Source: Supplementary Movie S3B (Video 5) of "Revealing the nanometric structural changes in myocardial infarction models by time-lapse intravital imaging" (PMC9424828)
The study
The authors image heart muscle cells in the exposed beating heart of living mice by two-photon microscopy, using a tissue stabilizer and image acquisition triggered by the electrocardiogram (ECG).

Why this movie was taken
It belongs to a set testing the imaging method, each part recorded at a different delay after the ECG R peak (0, 5, 10 or 20 ms; this one is probably 5 ms). The stabilizer rests on the left ventricle and the R wave triggers acquisition. No disease treatment is mentioned for this movie. Red is di-2-anepeq, injected into the tail vein, a dye that stains membranes, including the outer membranes and transverse tubules of cardiomyocytes. Single panel, 140 frames; the printed clock runs from 0 to 24.074 s, about 0.17 s per frame. Scale bar 20 µm.

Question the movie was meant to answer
How do the position and sharpness of the cells compare from frame to frame when acquisition is triggered at a fixed delay after the R peak?

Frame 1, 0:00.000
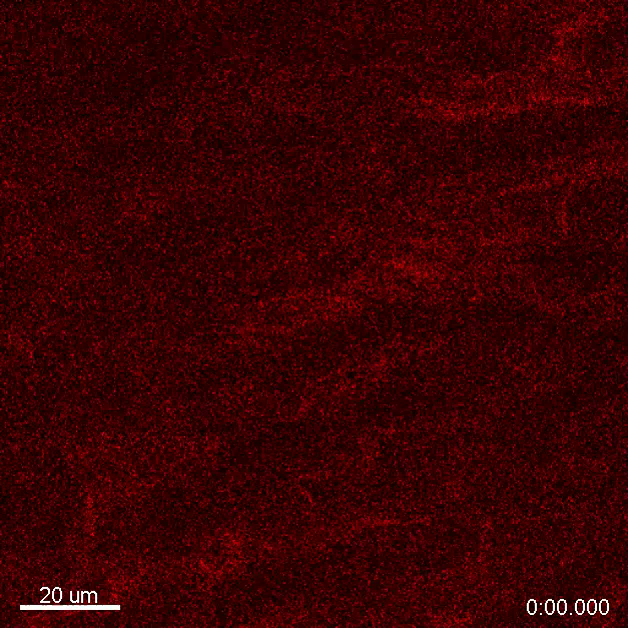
The tissue is the outer wall of a living mouse's left ventricle, where rod-shaped cardiomyocytes lie side by side, joined end to end at intercalated discs and threaded by capillaries. On each beat an action potential sweeps the sarcolemma and dives down the transverse tubules, where calcium entry triggers calcium release from the sarcoplasmic reticulum and the sarcomeres shorten. The R peak marks ventricular depolarization; about 5 ms later, the probable delay here, force is known to be only beginning to develop, so a scan lasting tens of milliseconds would run into contraction. At 0.17 s per frame, the series probably samples about one frame per beat, testing whether the muscle returns to the same place at the same phase.

In this first frame, di-2-anepeq gives only weak contrast: faint, oblique bands run roughly parallel across the field, probably sarcolemma and the narrow spaces between neighbouring myocytes, with darker cell interiors between them. No regular T-tubule striations can be resolved in the close-up. Wall motion during the scan, a plane slightly out of focus or sparse dye could each explain this, and a single frame cannot separate them. It sets the reference position for later beats.

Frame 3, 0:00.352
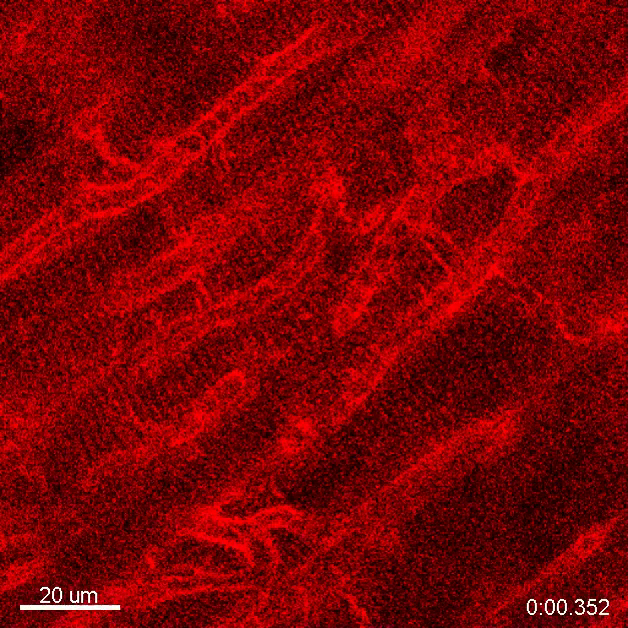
The ventricular wall does not return to the same place: over roughly two probable beats, a different set of cells and vessels occupies the field, and the myocytes' long axes lie more steeply than the faint bands did. The beating or still-settling wall probably slid and shifted in depth under the stabilizer; twisting or distortion during the scan could also tilt the fibres.

Di-2-anepeq now outlines long myocytes, and fine cross-striations in several interiors fit T-tubules near the Z-lines, suggesting that the muscle moved little while those lines were scanned. Paired membranes about 5 µm apart between myocytes are probably capillary walls, and the small dark profiles inside one could be blood cells. A jagged border crossing the fibre direction is probably an intercalated disc.

Such strong staining 0.35 s later makes sparse dye an unlikely cause of the faint first frame, which is therefore a poor position reference.

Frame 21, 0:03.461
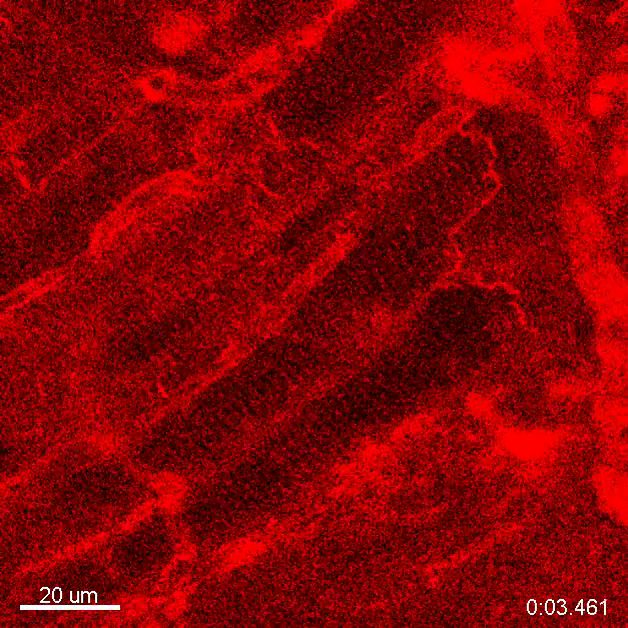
The ventricular wall slides back more and more slowly, while a faster swing appears on top of the slide. Compared every third probable beat, the jagged end of one dark myocyte moves about 15 µm between 0.87 and 1.39 s, 9 µm in the next half second and 3 µm in the one after, then shifts irregularly by 6–7 µm. Slow relaxation of displaced tissue probably explains the decay.

From one beat to the next the same myocytes are less steady. At 2.61 and again at 3.12 s they jump about 16 and 25 µm obliquely to their long axes, and mostly return within one beat. Jumps half a second apart suit ventilator breathing, which runs at 95 breaths per minute in a comparable study [PMC6079295], but no airway trace shows it.

Depth changes too: around 2.9 s the jagged border fades while a strongly stained tube about 9 µm wide, probably a small vessel, sharpens beside it; by 3.46 s the earlier plane is largely restored.

The border steps across two adjacent myocyte ends, strengthening its reading as an intercalated disc, where cells are known to be coupled mechanically and electrically.

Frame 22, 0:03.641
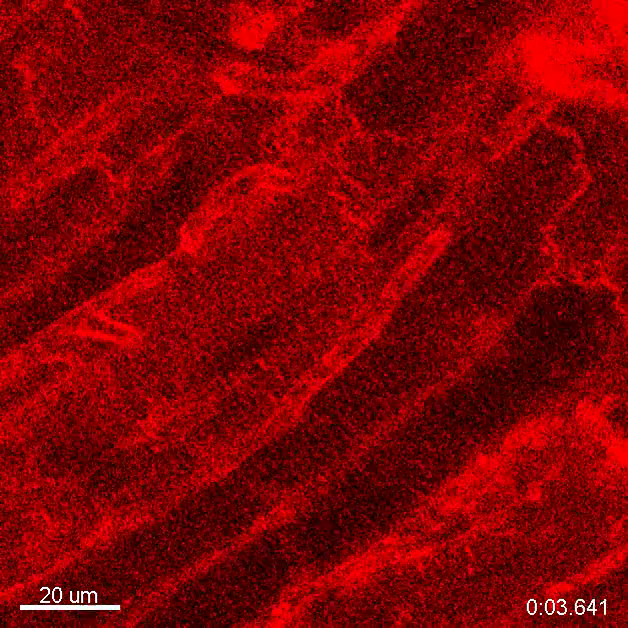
The ventricular wall swings sideways again: in 0.18 s, probably one beat, the same myocytes shift about 18–22 µm, obliquely to their long axes. The stepped border, probably an intercalated disc, travels about 19 µm with its outline preserved but fainter, and the neighbouring capillaries go with it. Spacing along the fibres between the disc and a vessel branch barely changes, so this looks like the wall being carried bodily rather than these cells shortening.

This is the third such jump, after those at 2.61 and 3.12 s, so it recurs on every third probable beat, about 0.52 s apart. That regularity fits breathing near 115 breaths per minute better than a chance off-rhythm beat, since lung inflation would move the wall at a fixed R-wave delay; airway pressure was not recorded.

The shift grows from the first-seen edge of the field to the opposite edge, and the myocytes tilt more steeply. Muscle still moving while the lines were scanned would do this, with later lines recording more travel; true shear under the stabilizer could look similar.

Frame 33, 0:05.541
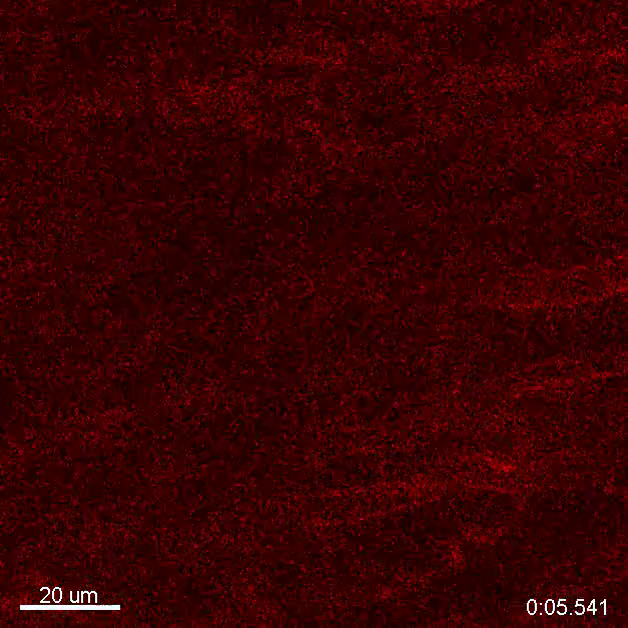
The ventricular wall keeps swinging on every third probable beat, then abruptly carries these myocytes out of the imaged plane. The probable intercalated disc lies about 20 µm back by 3.97 s, where curved, strongly stained tubes, probably small vessels, show that depth changed as well. It jumps out again at 4.15, 4.67 and 5.19 s, keeping its shape each time. Compared only at those outward beats, it creeps just 8 µm from its 3.64 s position.

One beat later, at 5.37 s, the pattern breaks: staining stays bright, but the fibres flatten from about 25–30° to 10° and the disc can no longer be found. A wall travelling fast while the lines were scanned would draw the fibres out this way. By 5.54 s almost all signal is lost, leaving faint, shallow bands much like the first frame. Lateral motion alone would smear membranes rather than darken the whole field, so the wall probably then moved in depth or lost optical contact.

The frames still arrive 0.17–0.18 s apart, so no skipped or premature beat is apparent. A deeper breath or gasp could cause this. Dye washout or bleaching is unlikely this fast, though recovery is not yet seen.

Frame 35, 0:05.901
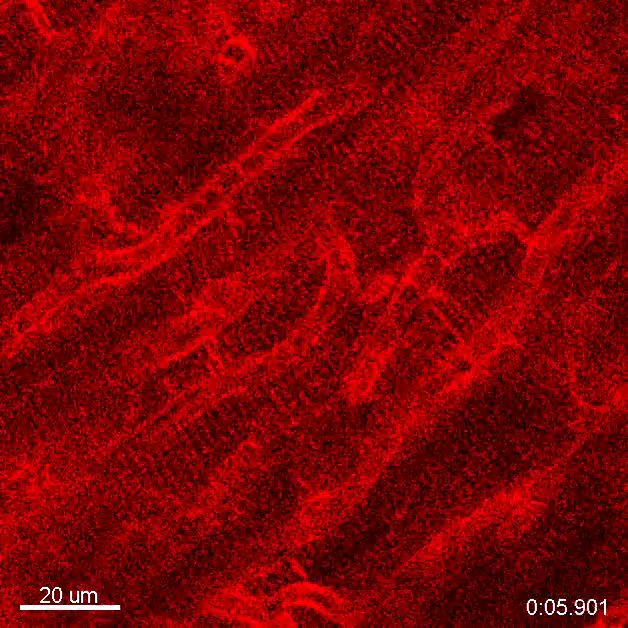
The ventricular wall brings stained muscle back into the imaged plane, so the blackout was a reversible displacement or loss of optical contact. Signal is still weak at 5.73 s, though the bands have already steepened, and most of the recovery comes in the next 0.17 s. Bleaching or washout could not reverse like this. Flattened, dark and dim frames in succession span about half a second, as long as one of the earlier three-beat swings, and the frames keep arriving every 0.17–0.19 s. An isolated mistimed trigger or a run of irregular beats is therefore unlikely; one deep breath or gasp fits better, but no ventilation trace is available to decide.

Di-2-anepeq again resolves fine cross-striations in several myocytes, probably T-tubules, so these cells moved little while those lines were scanned. A long pair of membranes about 5 µm apart, with small dark profiles between them, is probably a capillary containing blood cells; a nearby ring of similar size could be another cut crosswise. Curved vessels lie among the fibres, but the stepped disc is not clearly identifiable, so sharpness has returned without proof that the original position has.

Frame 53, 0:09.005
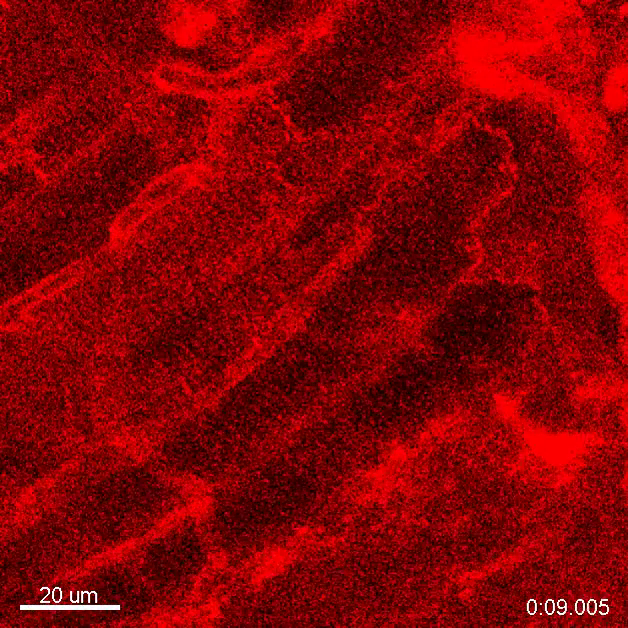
The ventricular wall brings the stepped disc back by 6.06 s, then lets the same myocytes slide more and more slowly. From 6.41 s, compared every third probable beat, the disc moves about 17, 10, 4–5, 3 and 3 µm, a little over 30 µm in all. It keeps its outline, so the wall moves these cells rather than shortening them.

The slide repeats the one near 0.9 s, with similar distances and the same delay after a faint frame. It carries every beat of the three-beat pattern along, so it is probably slow mechanical recovery after each disturbance rather than breathing sampled out of step.

The faster swing rebuilds meanwhile: the disc stands out to one side at 7.10, 7.61, 8.13 and 8.66 s, again on every third beat, by roughly 10–18 µm at the later ones. Comparing positions every half second therefore hides it.

Strongly stained structures, probably vessels, enter beside the disc, while the T-tubule striations clear at 5.90 s weaken. Depth or motion blur probably still varies, so stable position does not guarantee sharpness.

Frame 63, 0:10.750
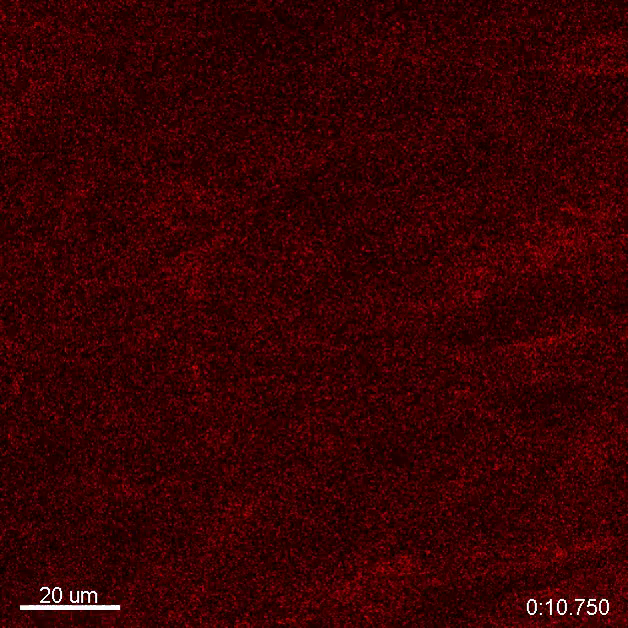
The ventricular wall goes on swinging these myocytes every third probable beat, then carries them out of optical reach again. The probable disc jumps out at 9.19, 9.70 and 10.23 s by about 14–21 µm and comes back between; by 9.87 s it is within 3 µm of its 9.00 s position. At 9.51 s it lies about 8 µm the other way, strongly stained tissue beyond it about 14 µm. The shift again grows toward the last-scanned tissue, which probably reflects motion during the scan, although active shortening could contribute. At 9.51 s the last-scanned third also loses its long myocyte borders, suggesting that depth changed too.

At 10.56 s the fibres flatten to about 6°, with staining only a little dimmer and the disc lost from view, just as one beat before the previous blackout. By 10.75 s only faint, shallow bands remain, 5.2 s after that blackout, itself 5.5 s after the faint first frame. This spacing favours a recurring disturbance over chance irregular beats, and frames still come every 0.15–0.19 s. It is about ten times slower than the three-beat swing, so a periodic gasp or a deeper machine breath is a better guess than an ordinary breath.

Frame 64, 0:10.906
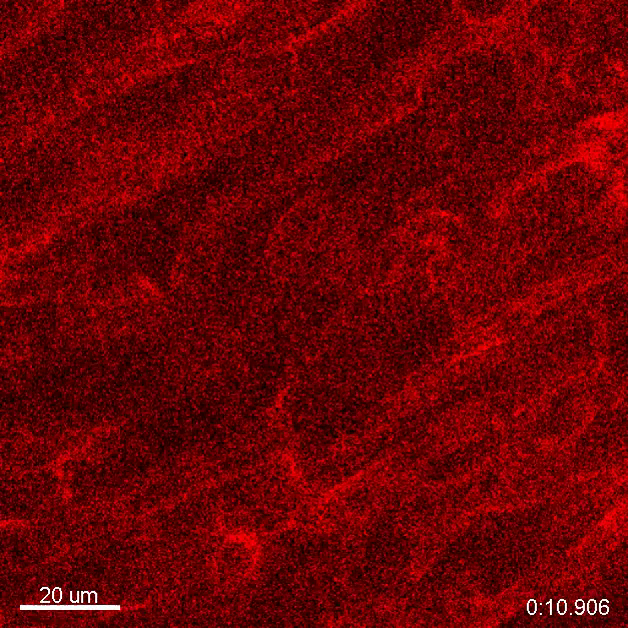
The ventricular wall brings stained muscle back toward the imaged plane within 0.16 s, probably one beat, so this blackout, like the one near 5.5 s, is reversible. Recovery is only partial: di-2-anepeq again marks long myocyte borders, a ring about 8 µm wide that is probably a small vessel cut crosswise, and a strongly stained branching structure that may be another vessel. Borders stay soft and no T-tubule striations resolve, so these cells are probably still moving during the scan or lie slightly out of focus.

The fibres steepen as signal returns, as they did at 5.73 s. Fibre direction is known to turn through the ventricular wall by only about a degree per 10 µm, so a small depth shift is unlikely to explain this tilt; motion distorting the scan fits better. Short jagged borders cross the fibre direction and could be intercalated discs, but none can be matched confidently to the stepped one, so return to the earlier position is unproven.

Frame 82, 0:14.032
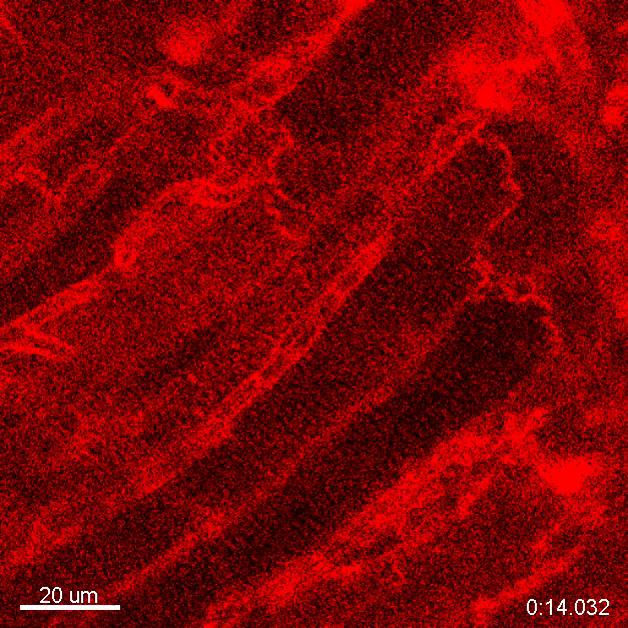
The ventricular wall brings the stepped disc back by 11.27 s, settling the doubt I left at 10.9 s, and then carries the same myocytes along another slowing slide. At half-second steps the probable intercalated disc moves about 21, 9, 5, 8 and finally 2 µm, roughly 40 µm in all. This third slide after a faint frame strengthens the case for a recurring mechanical disturbance followed by slow recovery.

The faster swing returns as well: the disc jumps out by about 12–18 µm at 12.64, 13.16 and 13.68 s, every third probable beat, and steps back between. Half-second comparisons always catch nearly the same part of this swing, which is probably breathing.

The extra shift between 12.98 and 13.51 s is graded: first-scanned tissue moves about 6 µm, the disc 8 µm and strongly stained tissue beyond it about 13 µm. That pattern fits movement during the scan better than these cells shortening.

The disc's folded outline stays traceable throughout, although a curved vessel sharpens briefly at 12.11 s, so depth varies too. By 14.03 s di-2-anepeq still marks the disc clearly, arguing against substantial dye loss.

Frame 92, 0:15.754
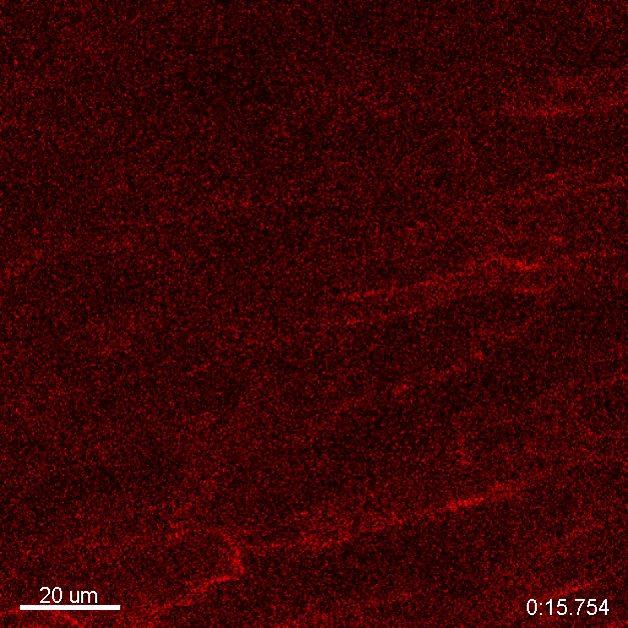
The ventricular wall repeats the sequence that preceded the last blackout, strengthening the case for a recurring mechanical disturbance. Until 15.41 s it swings the probable intercalated disc every third probable beat: the disc stands about 10–15 µm out at 14.19, 14.71 and 15.23 s, returns between, and at 15.41 s lies within 2 µm of its 14.37 s position.

Depth changes as well. At 14.88 s, in the last-scanned tissue, myocyte borders give way to diffuse signal, while a tube about 11 µm wide sharpens beside the disc; dark profiles inside it are probably blood cells. Similar excursions came near 3.97 and 9.51 s.

At 15.58 s the fibres flatten to about 8° while staining stays bright, and the disc is lost; one beat later, at 15.75 s, almost all signal has gone, leaving shallow bands and one short stepped border that cannot be matched to the disc. Flattening has now come one beat before the last three blackouts, so the wall probably moves fast in the plane before it leaves it. Dark frames recur every 5.0–5.5 s. Gasps or deeper machine breaths remain guesses, but R-wave triggering clearly does not cancel this motion.

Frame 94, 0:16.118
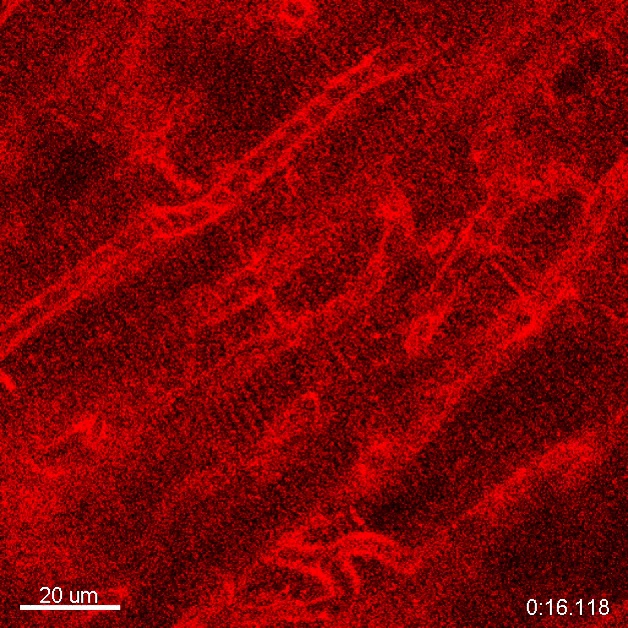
The ventricular wall brings stained muscle back into the imaged plane over two probable beats, so this blackout is reversible too. Signal is still weak at 15.92 s, and most of it returns in the next 0.19 s as the fibres steepen, the same order as near 5.7–5.9 s.

The view also resembles the one I described at 5.90 s: a long capillary about 5 µm wide holds a file of small dark profiles, probably blood cells, with a ring-shaped cross-section nearby and curved vessels among the fibres. The wall therefore probably retraces a similar path in each disturbance, rather than slipping to a new resting place. The stepped disc cannot be identified confidently.

Di-2-anepeq resolves striations roughly 2 µm apart in one myocyte, fitting T-tubules at sarcomere spacing, so that cell barely moved while scanned. Elsewhere, myocyte borders stay diffuse beside sharp curved vessel membranes, which suggests uneven depth or slanted borders more than motion blur.

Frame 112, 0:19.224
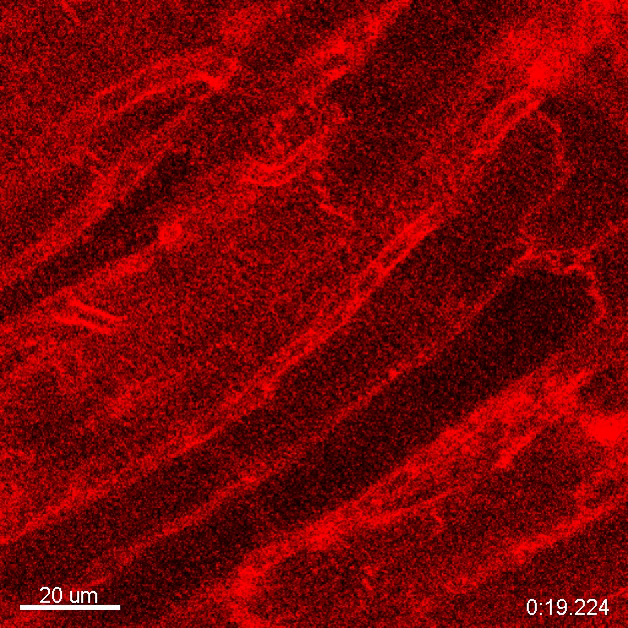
The ventricular wall brings the stepped disc back by 16.28 s and begins a fourth slowing slide after a dark frame, so the disturbance is now clearly recurrent, though its source stays unmeasured. From 16.63 s, at half-second steps, the probable intercalated disc moves about 17, 9, 6–7, 3 and 5 µm.

The three-beat swing rides on this slide. The disc jumps out by about 12–27 µm at 17.67, 18.18, 18.71 and 19.22 s and returns between, so frames half a second apart agree while neighbouring frames do not. Breathing near 115 per minute remains the likeliest cause.

The myocytes probably return to nearly the same length at matching beats: from 17.15 to 19.22 s the disc, first-scanned vessels and strongly stained tissue beyond the disc all shift about 17 µm together. This favours transport of the wall over shortening.

The wall also moves in depth. Around 18.5 and 18.9 s different vessel segments sharpen and myocyte borders in the last-scanned tissue turn diffuse; by 19.22 s the plane of 17.15 s is largely restored. T-tubule striations, strongest at 16.12 s, are already weaker by 16.63 s and change little afterwards, so the steadiest position is again not the sharpest.

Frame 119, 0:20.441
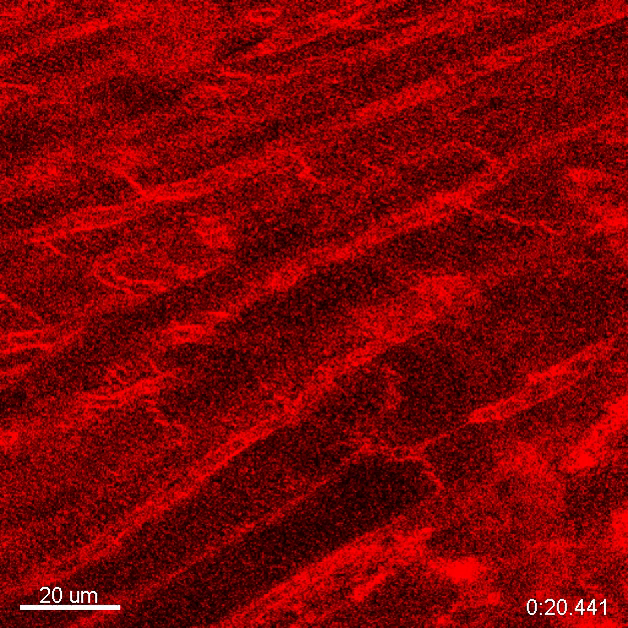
The ventricular wall continues its three-beat swing, then throws these myocytes much farther. The probable intercalated disc moves about 16 µm by 19.56 s, as last-scanned myocyte borders blur, and jumps back out by 19.75 s. By 20.27 s, six probable beats after 19.22 s, it lies within about 3 µm of its 19.22 s position, before moving about 50 µm in 0.17 s, probably one beat.

This jump comes 4.7 s after the last dark frame, and its flattened fibres and bright staining match the frames at 5.37, 10.56 and 15.58 s, each one beat before a blackout, so it is probably the recurring disturbance beginning again. The fibres flatten less this time, to about 20° rather than 6–10°, and the disc stays recognizable, with new myocytes and a probable vessel entering beyond its ends.

The displacement falls from roughly 55 µm in the earlier-scanned part of the disc to 40 µm in later-scanned strongly stained tissue. A wall already rebounding during the scan would do this, and may explain the shallow bands in the dark frames, although real tissue distortion could contribute.

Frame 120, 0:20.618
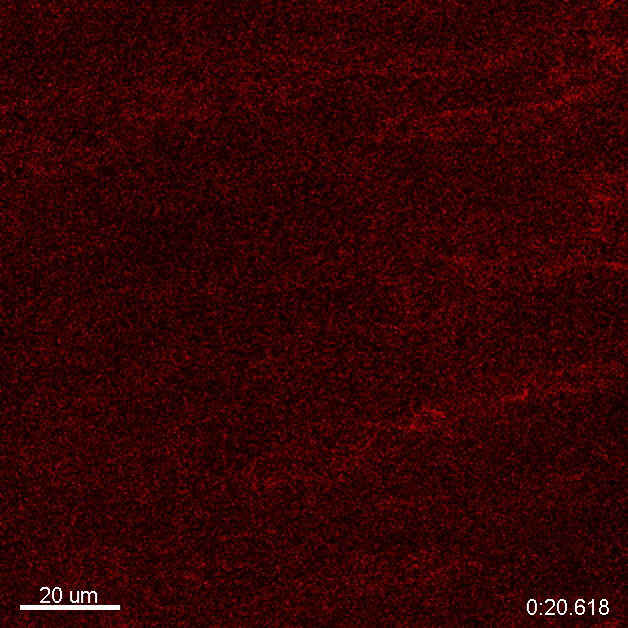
The ventricular wall now carries the myocytes out of optical reach one probable beat after throwing them about 50 µm sideways, so that jump was indeed the disturbance beginning. In-plane transport came first and loss of signal followed within 0.18 s, the same order as near 5.4, 10.6 and 15.6 s. Di-2-anepeq brightness falls almost everywhere rather than spreading into blur, which again points to depth or optical contact, not sideways motion alone.

The few membranes still visible lie at a shallower angle than the already tilted fibres of the previous frame. This progressive flattening fits a wall moving during the scan, though tissue distortion remains possible. A short folded patch could be part of an intercalated disc or a vessel wall, but it cannot be matched to the tracked disc.

This dark frame comes 4.9 s after the last one, following spacings of about 5.5, 5.2 and 5.0 s. Frames still arrive every 0.17–0.18 s, so a missed or extra beat is not apparent. Ordinary breaths slipping against the heartbeat would not explain flattening and loss on consecutive beats well; a separate slow event, such as a gasp that is becoming more frequent, fits better but stays a guess.

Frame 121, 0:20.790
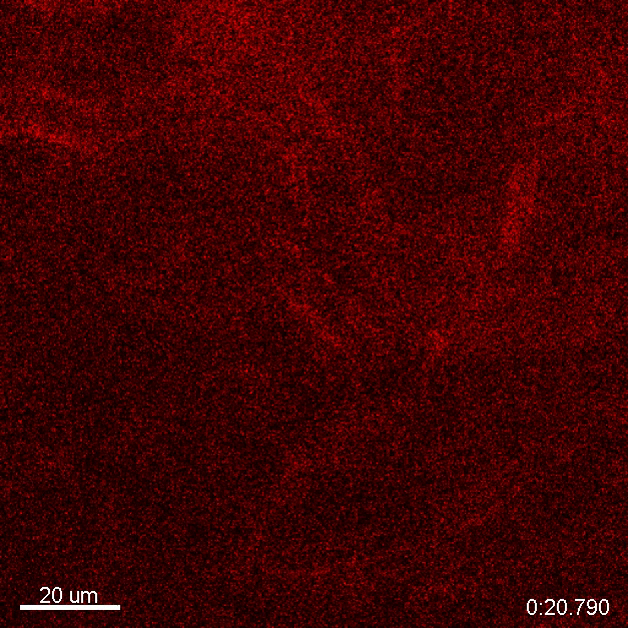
The ventricular wall stays out of optical reach for a second probable beat, but it has not stayed still: the shallow, nearly parallel membrane bands of 0.17 s earlier are gone. In their place di-2-anepeq marks only diffuse patches, including a steep one about 18 µm long and 5–6 µm wide, while fainter bands elsewhere slope the opposite way. No myocyte border, T-tubule striation or stepped disc can be identified.

Shear during the scan would tilt neighbouring parallel fibres alike, so these mixed directions suggest that different structures, perhaps out-of-focus vessels or a different layer of the wall, have entered the plane. Uneven tissue distortion is another possibility. The soft edges fit a depth error or residual motion.

Two poor frames in a row match the disturbances near 5.5 and 15.8 s, where stained muscle returned on the next frame; at 10.9 s it returned sooner. Recovery has not yet begun clearly here, so the wall's path probably varies between otherwise similar disturbances.

